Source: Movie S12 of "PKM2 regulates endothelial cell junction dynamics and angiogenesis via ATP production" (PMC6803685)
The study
The authors silence PKM2, or inhibit it with shikonin, in human umbilical vein endothelial cells (HUVECs) and in mouse retina, and test its role in cell-cell junctions, migration and vessel sprouting.

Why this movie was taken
It is one of a set of live recordings of junctions and actin, with or without shikonin, before and after adding VEGF. This one is the vehicle-treated (no shikonin) culture with 50 ng/ml VEGF by the movie legend and methods; the figure legend says 20 ng/ml. HUVECs carry LifeAct-EGFP from a lentivirus, which labels F-actin (green); brightness may differ between cells with expression level. Single panel, live confocal imaging at 37 °C. 15 frames, clock 00:00 to 00:14 min. The methods give one frame per minute (about 14 min in all), but this movie's legend says one per second with an mm:ss clock, so the interval is uncertain; one minute seems more likely. Scale bar 10 µm.

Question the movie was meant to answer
How does F-actin behave over time, especially at the borders between cells, in VEGF-treated cells without the inhibitor?

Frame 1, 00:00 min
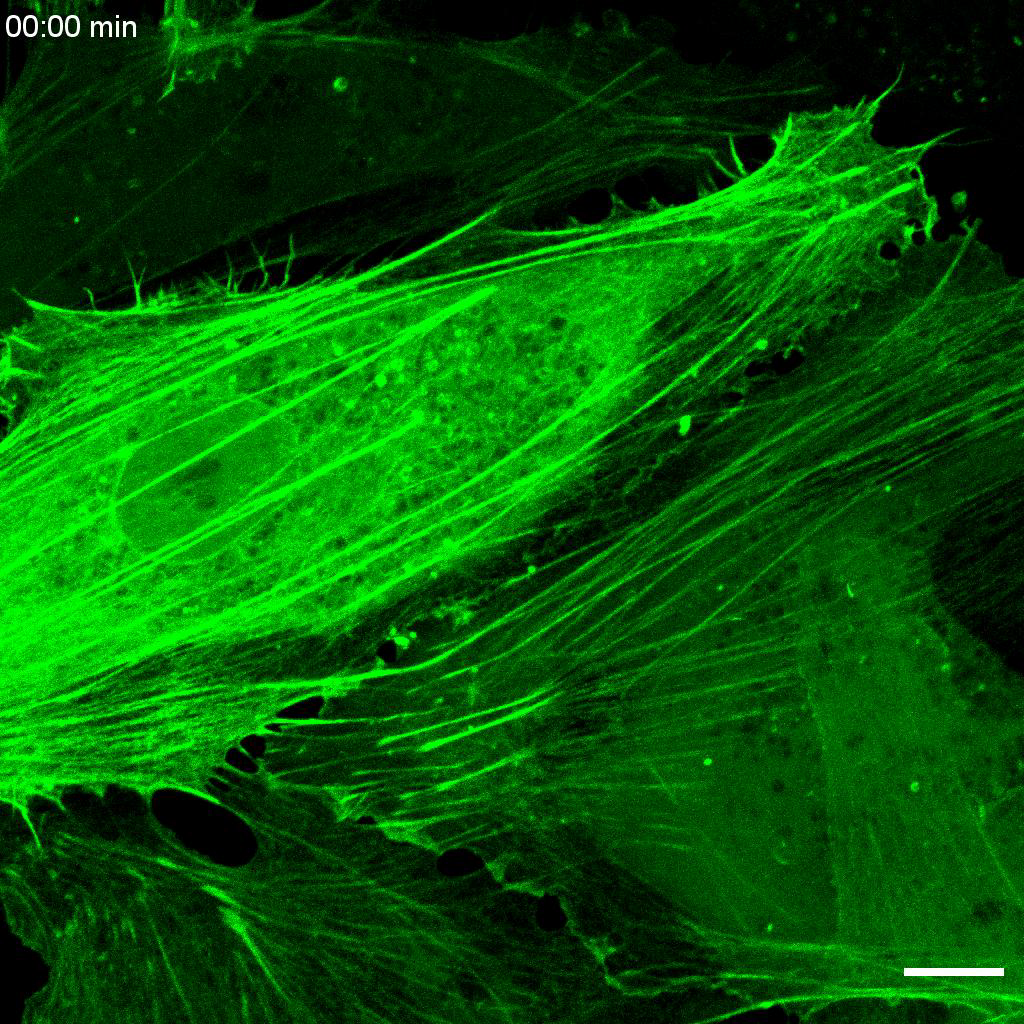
These HUVECs form a nearly closed monolayer whose borders look under tension and incompletely sealed. Endothelial cells normally join through VE-cadherin, which catenins link to actin. Myosin II-driven stress fibres pull on these contacts, while Rac and Arp2/3 drive small protrusions, junction-associated intermittent lamellipodia (JAIL), that overlap the neighbour and lay down new VE-cadherin (PMC5738342, PMC7815704). In other endothelial work, VEGF acting through VEGFR2 loosens junctions and raises this activity. Actin turnover consumes ATP, so the study asks whether PKM2-dependent glycolysis supports it; in this vehicle-plus-VEGF culture PKM2 is uninhibited.

LifeAct-EGFP shows the central cell packed with long, parallel stress fibres along its axis, some passing over or under the nucleus. The diffuse cytoplasmic signal is probably unbound reporter, and the cell's greater brightness may reflect expression rather than more F-actin. Along its upper edge, fine actin spikes reach toward the neighbour; these could be filopodia or retraction fibres. On its lower side, rounded gaps separated by thin actin-containing bridges suggest contacts held at discrete points while the membrane between them has parted. The narrow end carries a spiky, actin-rich margin facing open space.

A companion recording of these same cells without VEGF already shows the stress fibres, the large oval gap and holes along the lower seam. Those features therefore need no VEGF. VE-cadherin is unlabelled, and one frame cannot show whether gaps are opening or closing.

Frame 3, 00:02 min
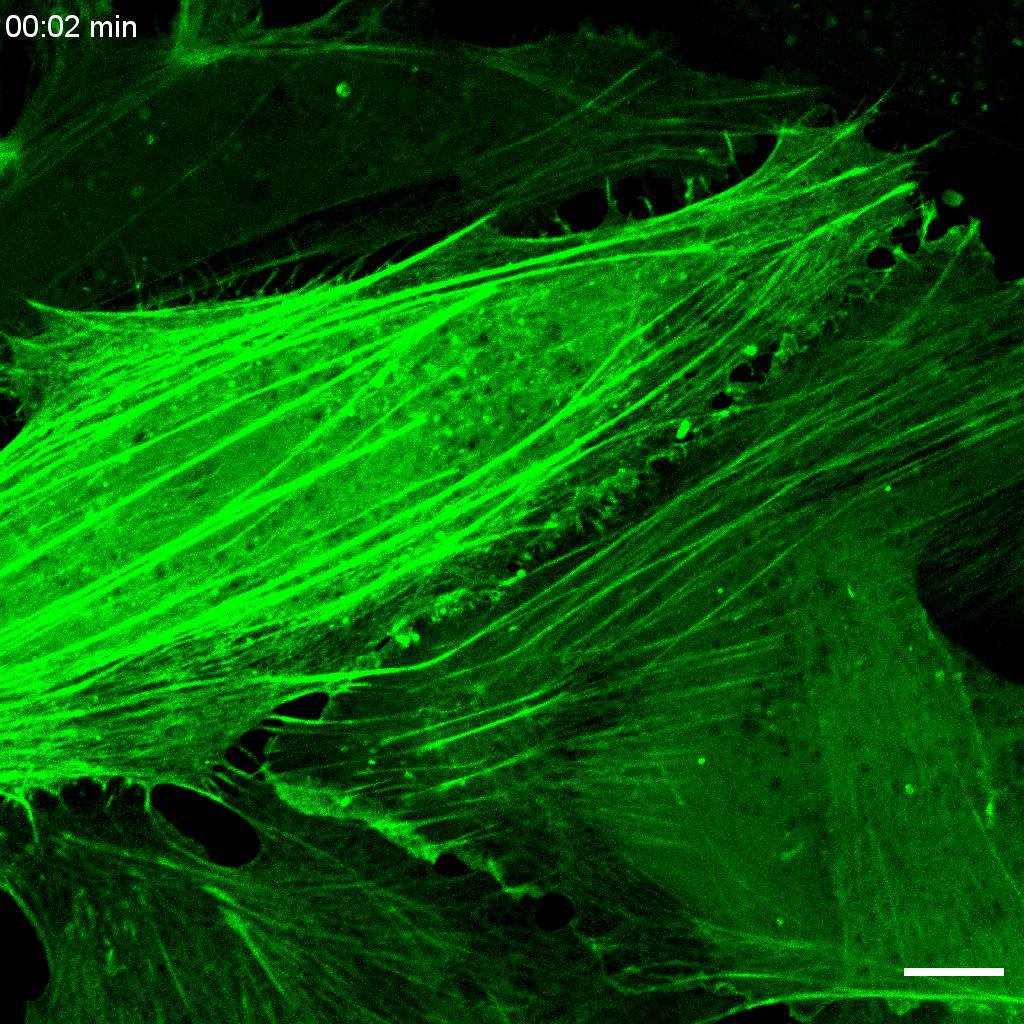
The right-hand and lower cells are covering parts of their shared border with new actin-rich membrane, while other contacts open further. LifeAct-EGFP spreads along this seam from a thin ragged line into a broad band, mostly in the second half of the interval; a small gap disappears beneath it and the next one shrinks by nearly half. This fits an Arp2/3-driven JAIL, which in other endothelial work renews VE-cadherin contacts (PMC7815704), but whether this one restores adhesion cannot be seen. Ruffled actin also builds along the central cell's lower-right border, where another hole shrinks to a slit.

Separation proceeds elsewhere. At the three-cell corner the bridged gaps widen, the uppermost from about 3 to nearly 6 µm², and the farthest seam hole grows by half or more. Toward the central cell's narrow end the opening along its upper edge widens too, leaving actin spikes spanning it. The large oval gap barely changes. Repair and separation are therefore local, probably reflecting different balances of protrusion and myosin pull.

The central cell's sharper stress fibres are not clear evidence of assembly: its nuclear outline fades too, mostly in the first half, suggesting that focus moved basally, which may also exaggerate some border changes.

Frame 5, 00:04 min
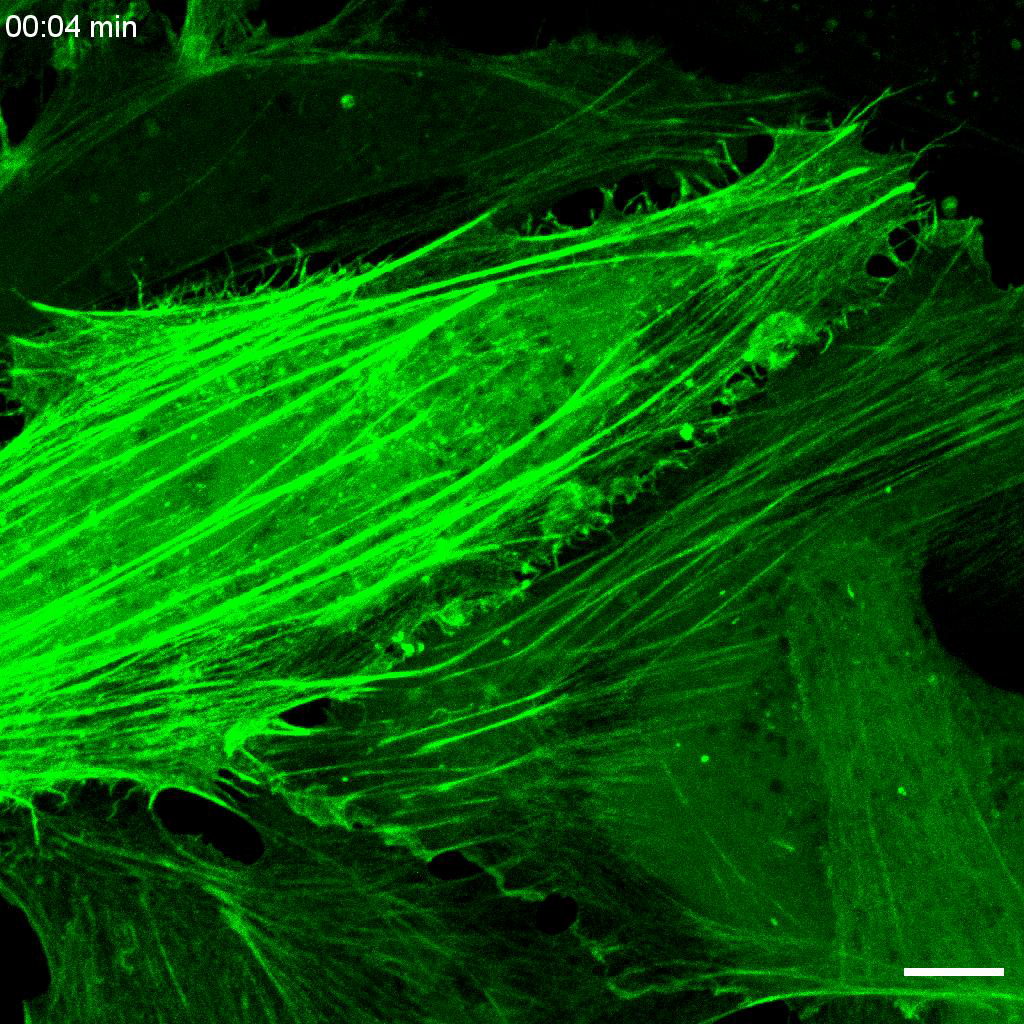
Border actin is turning over quickly while the stress fibres keep their layout, so the cells are patching contacts without dismantling their contractile scaffold. Where the central, right-hand and lower cells meet, an actin-rich sheet first spreads across the bridged gaps and the uppermost hole narrows from nearly 6 to about 2 µm². Then the LifeAct-EGFP signal condenses into a dense knot below that hole, and the hole reopens to its earlier size. This suggests Arp2/3-driven protrusion followed by bundling or myosin-driven compaction that may have pulled the edge back, though neither is labelled.

The broad band along the right-hand/lower seam shifts toward this corner, then thins and fragments, and the seam hole that had narrowed beside it reopens. It was thus a transient protrusion. The farthest seam hole stays wide, while the large oval gap shrinks by roughly a sixth as a ragged edge advances from the lower cell.

Late in the interval, a rounded ruffle appears on the central cell's lower-right border beside the slit-like holes. Along its upper edge, curled, branching spikes multiply and subdivide the opening that had been widening, so that separation is partly reversed. Near the narrow end, however, a small hole enlarges. Coverage still does not prove restored adhesion.

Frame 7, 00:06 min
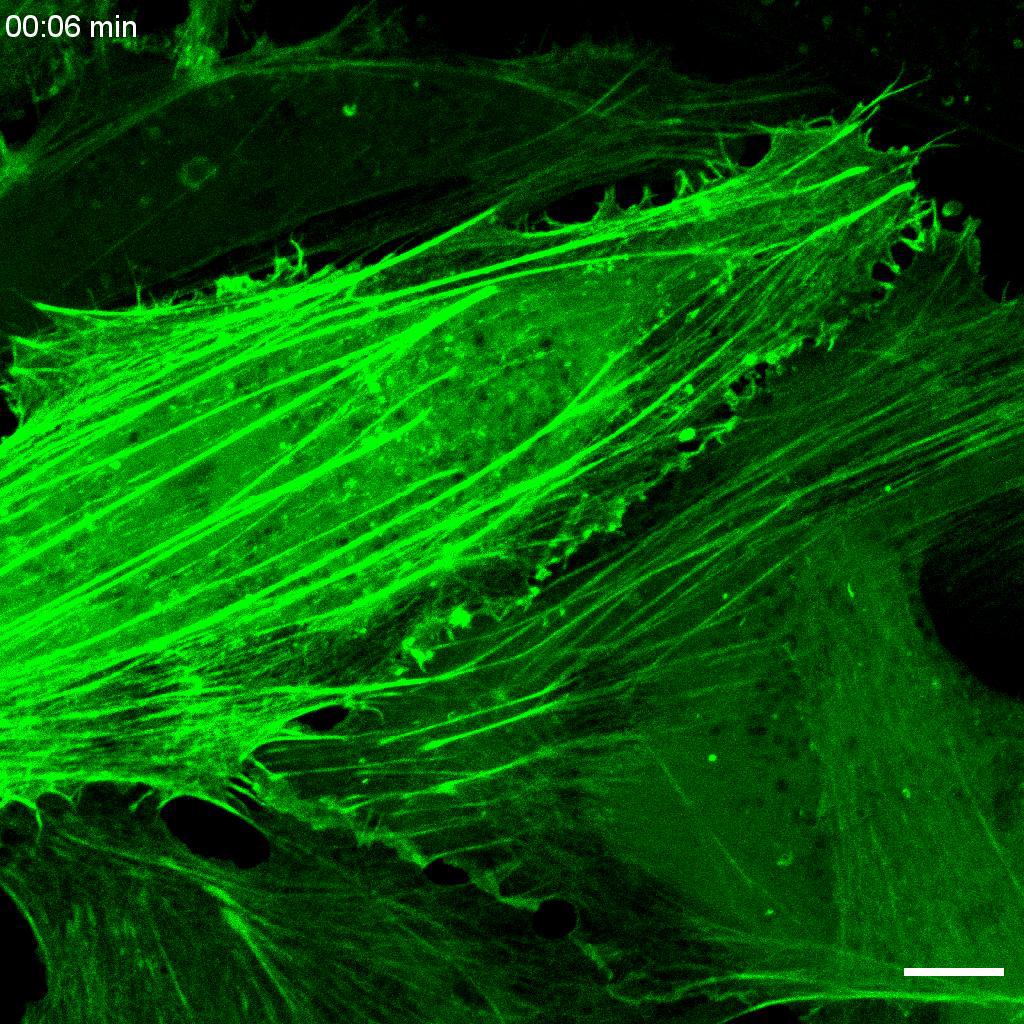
Protrusions at the central cell's borders have unequal lifetimes: some collapse within a few frames, while a compact F-actin patch endures and the stress fibres keep their layout. On the lower-right border, the rounded ruffle persists through the first half of the interval, then disappears. A second ruffled patch fades, leaving a ragged edge with short spikes and bright F-actin spots beside small open gaps. Arp2/3 networks probably disassembled there, perhaps with myosin-driven retraction, though a ruffle could also have left the focal plane. Nearer the three-cell corner, however, a compact patch stays in place and brightens, so branched actin may be sustained at that one site.

At the three-cell corner itself, the dense knot first broadens, then disperses into finer fibres without sealing the hole. This weakens my earlier idea of lasting compaction.

Along the upper edge, separate spikes give way late to a dense actin patch, but spikes across the wider opening shorten and it stays open. At the narrow end, thickening actin bridges leave narrower, slit-like holes. The large oval gap and the holes along the lower seam persist, so rapid remodelling is not producing general closure.

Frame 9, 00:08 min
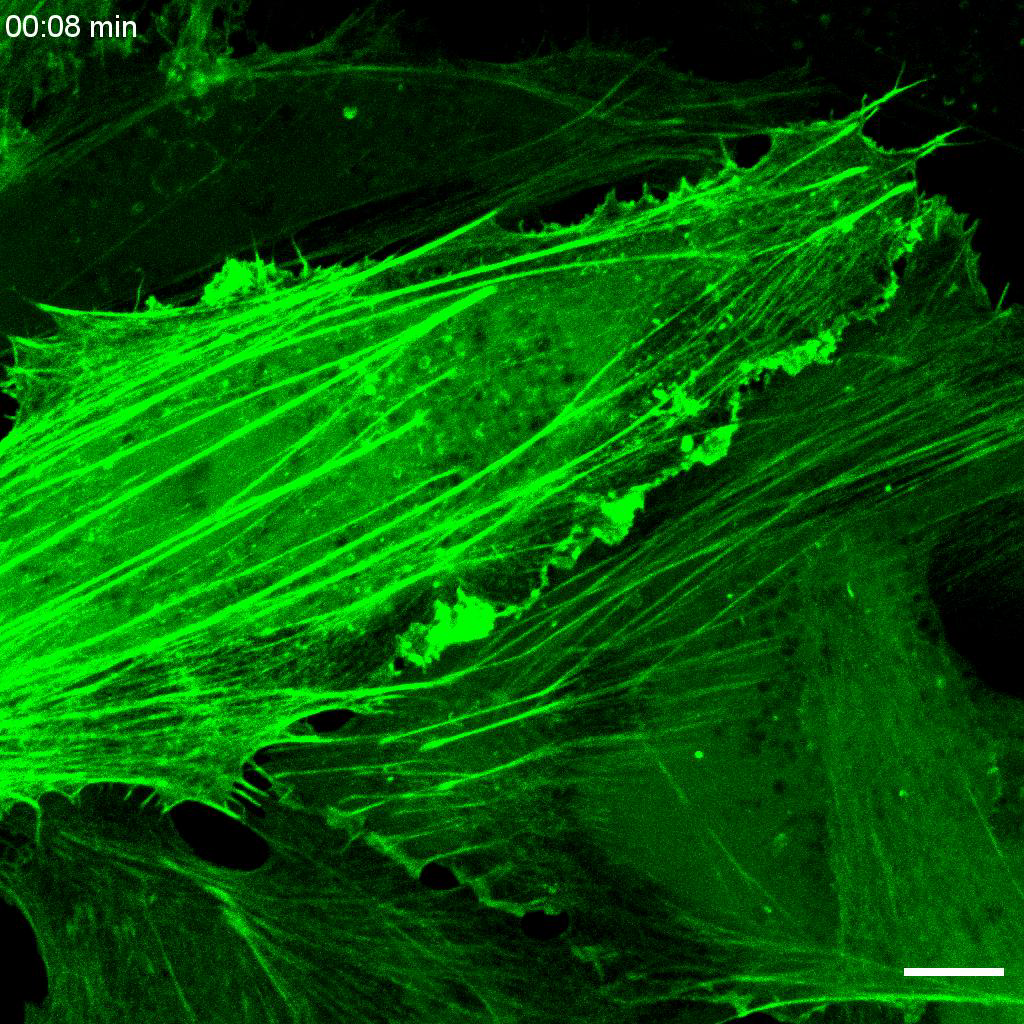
The central cell now launches a burst of protrusion along most of its lower-right border. The largest ruffle grows out of the compact F-actin patch that had persisted near the three-cell corner: its bright area roughly doubles in the first half of the interval and triples or more in the second. Other patches appear at or near sites where ruffles had faded, joined by a new one just inside the margin. This progressive growth suggests branched actin assembly, probably Arp2/3-driven downstream of Rac, although a small focus change could exaggerate it. The border therefore combines regrowth after collapse with expansion from a lasting focus.

The burst covers much of the row of slit-like gaps, and near the narrow end a ragged actin seam replaces the bridged holes, mostly in the second half. The earlier absence of general closure no longer describes this border, though restored adhesion remains unproven.

Coverage is lost elsewhere: at the three-cell corner, slits reopen between the actin bridges where the sheet and knot had been. The farthest seam hole shrinks by a quarter or more as actin gathers on its rim. The upper-edge patch also grows, but spikes across the nearby opening shorten late without closing it. The oval gap and the stress fibre layout persist, so remodelling remains border-specific.

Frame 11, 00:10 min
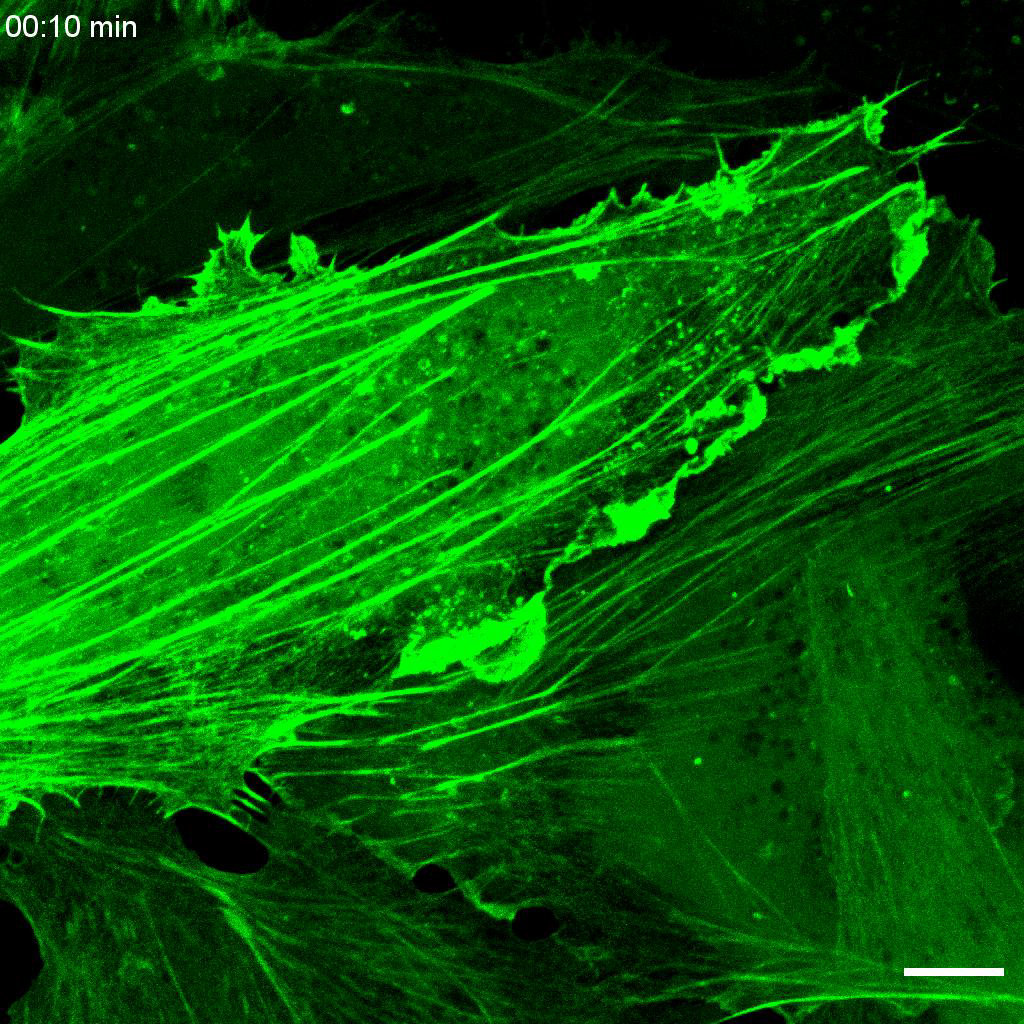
The central cell's protrusive burst continues and now pushes outward, the dense F-actin along its lower-right border spreading over roughly three times the area. Its largest ruffle, nearest the three-cell corner, first broadens into a patchy network, then forms a dense band with a rounded front about 5 µm farther over its neighbour. That pace suits Arp2/3-driven protrusion if frames are a minute apart; at one-second intervals it would be implausibly fast. F-actin puncta gather behind this ruffle and others; they may be endocytic or macropinocytic structures, or remnants of disassembling ruffles.

At the corner, the remaining upper hole almost vanishes in the first half and is gone by the end. A dim sheet of membrane replaces it while actin thickens at its inner corner, so coverage there was delayed, not failed. The neighbouring bridged slits, oval gap and lower-seam holes persist.

On the upper edge, a dense ruffle extends and then becomes spikier as a second, rounded one rises beside it. Near the narrow end the small hole appears covered, and a dense ruffle thickens over the site. The right-hand cell's free margin begins to extend as well. Stress fibres keep their layout, showing that broad edge advance does not require dismantling them.

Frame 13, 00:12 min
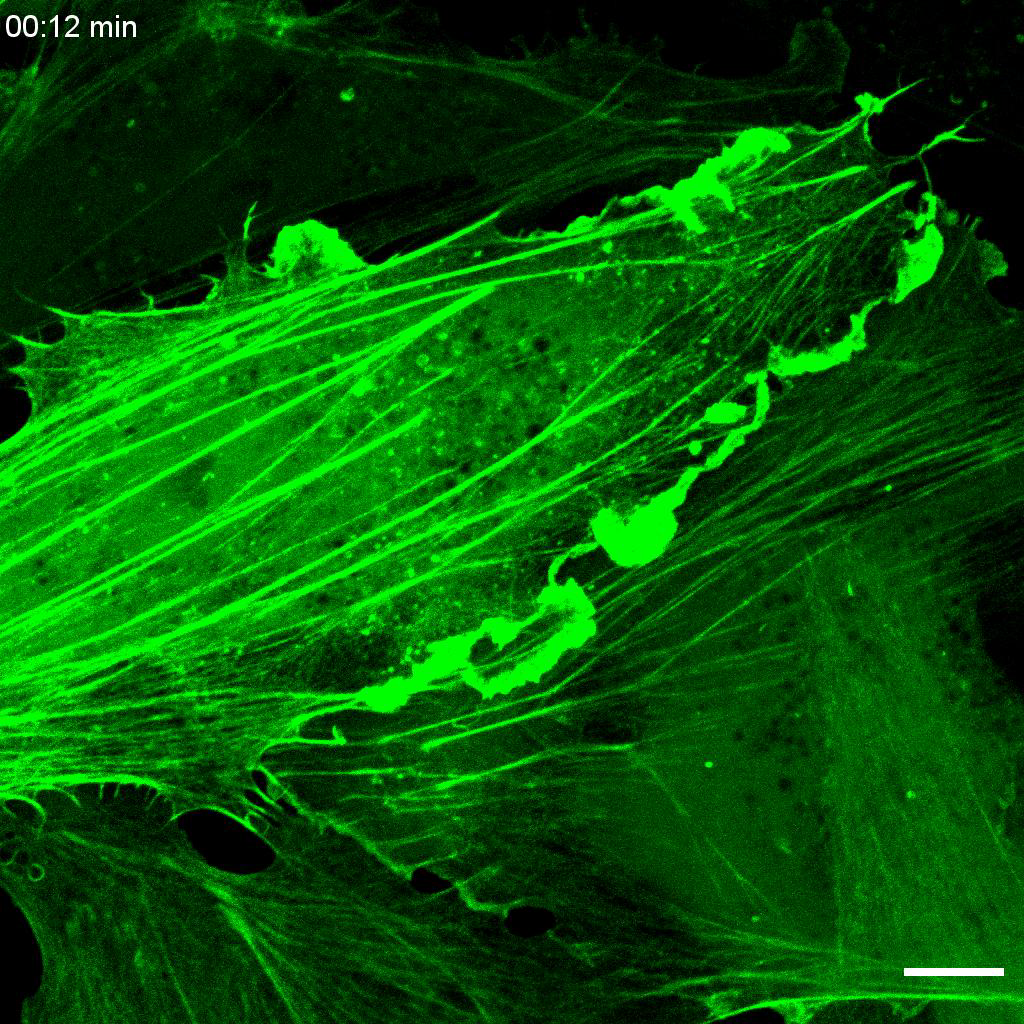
The central cell sustains and redistributes its protrusive burst on both sides rather than collapsing again. Its largest lower-right ruffle hollows into an actin-rich rim around a dimmer interior, while its front advances about 5 µm along the border toward the narrow end. Actin is probably assembling at that rim as the older network behind it disassembles; a folding, cup-like ruffle is also possible. The next ruffle swells into a compact lobe, mostly in the first half.

On the upper edge, the spiky patch shrinks to thin spikes as the rounded ruffle beside it expands, and the patch nearer the narrow end extends along the margin. At the narrow end itself, the edge between stress-fibre tips pulls back late, leaving a thin actin tether, so this cell protrudes at its sides while part of its end retracts.

The upper neighbour pushes a faint lamellipodium into open space, and the right-hand cell's lamellipodium widens and then begins to withdraw, so this activity is not unique to the brightest cell.

Many F-actin puncta behind the ruffles fade, mostly late, consistent with disassembly or vesicles shedding actin. The lower seam sharpens into a thinner line, but its holes, the oval gap and the stress fibres persist.

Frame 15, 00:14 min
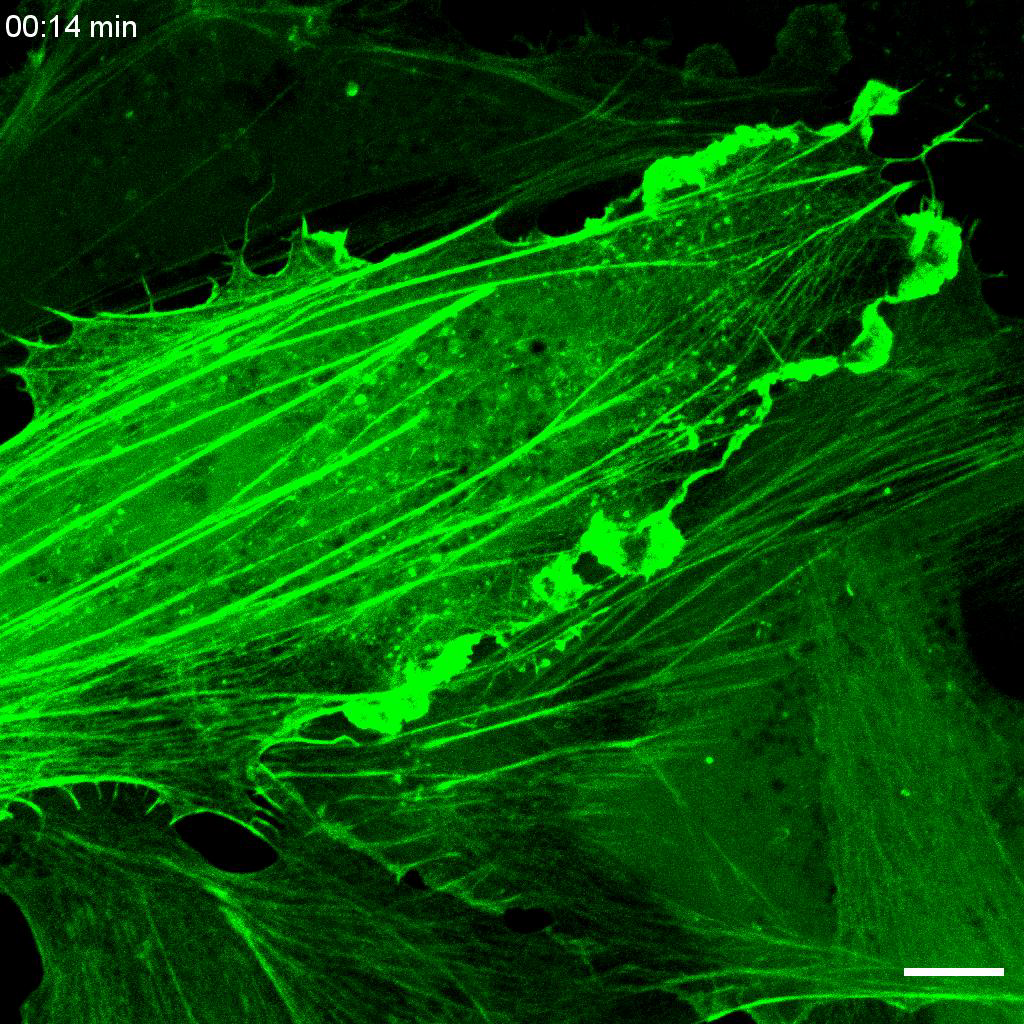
The central cell's protrusive burst is breaking up, with old ruffles collapsing as others grow toward its narrow end. The actin rim of the largest lower-right ruffle breaks open in the first half, then retreats and leaves F-actin fragments and short spikes over the neighbour, probably ruffle remnants or retraction fibres. Even this longer-lived protrusion was therefore temporary. The compact lobe beside it hollows and splits, and an isolated inner patch disperses into puncta, consistent with Arp2/3 network disassembly.

Meanwhile, the patch nearest the three-cell corner thickens, and narrow-end ruffles swell and curl outward; one rounds up around the base of a tip spike, in open space. On the upper edge, the rounded ruffle collapses to spikes, mostly late. The two neighbours diverge: the upper one broadens its lamellipodium and starts a second, while the right-hand cell withdraws its own.

Along the lower seam, actin thins and fragments as one hole shrinks by more than half, so closure need not require a dense band. The oval gap remains, about a quarter smaller than at the start, and the stress fibres persist. With PKM2 uninhibited, border actin turns over rapidly against a stable contractile scaffold, though this movie alone cannot assign that to VEGF or glycolysis.

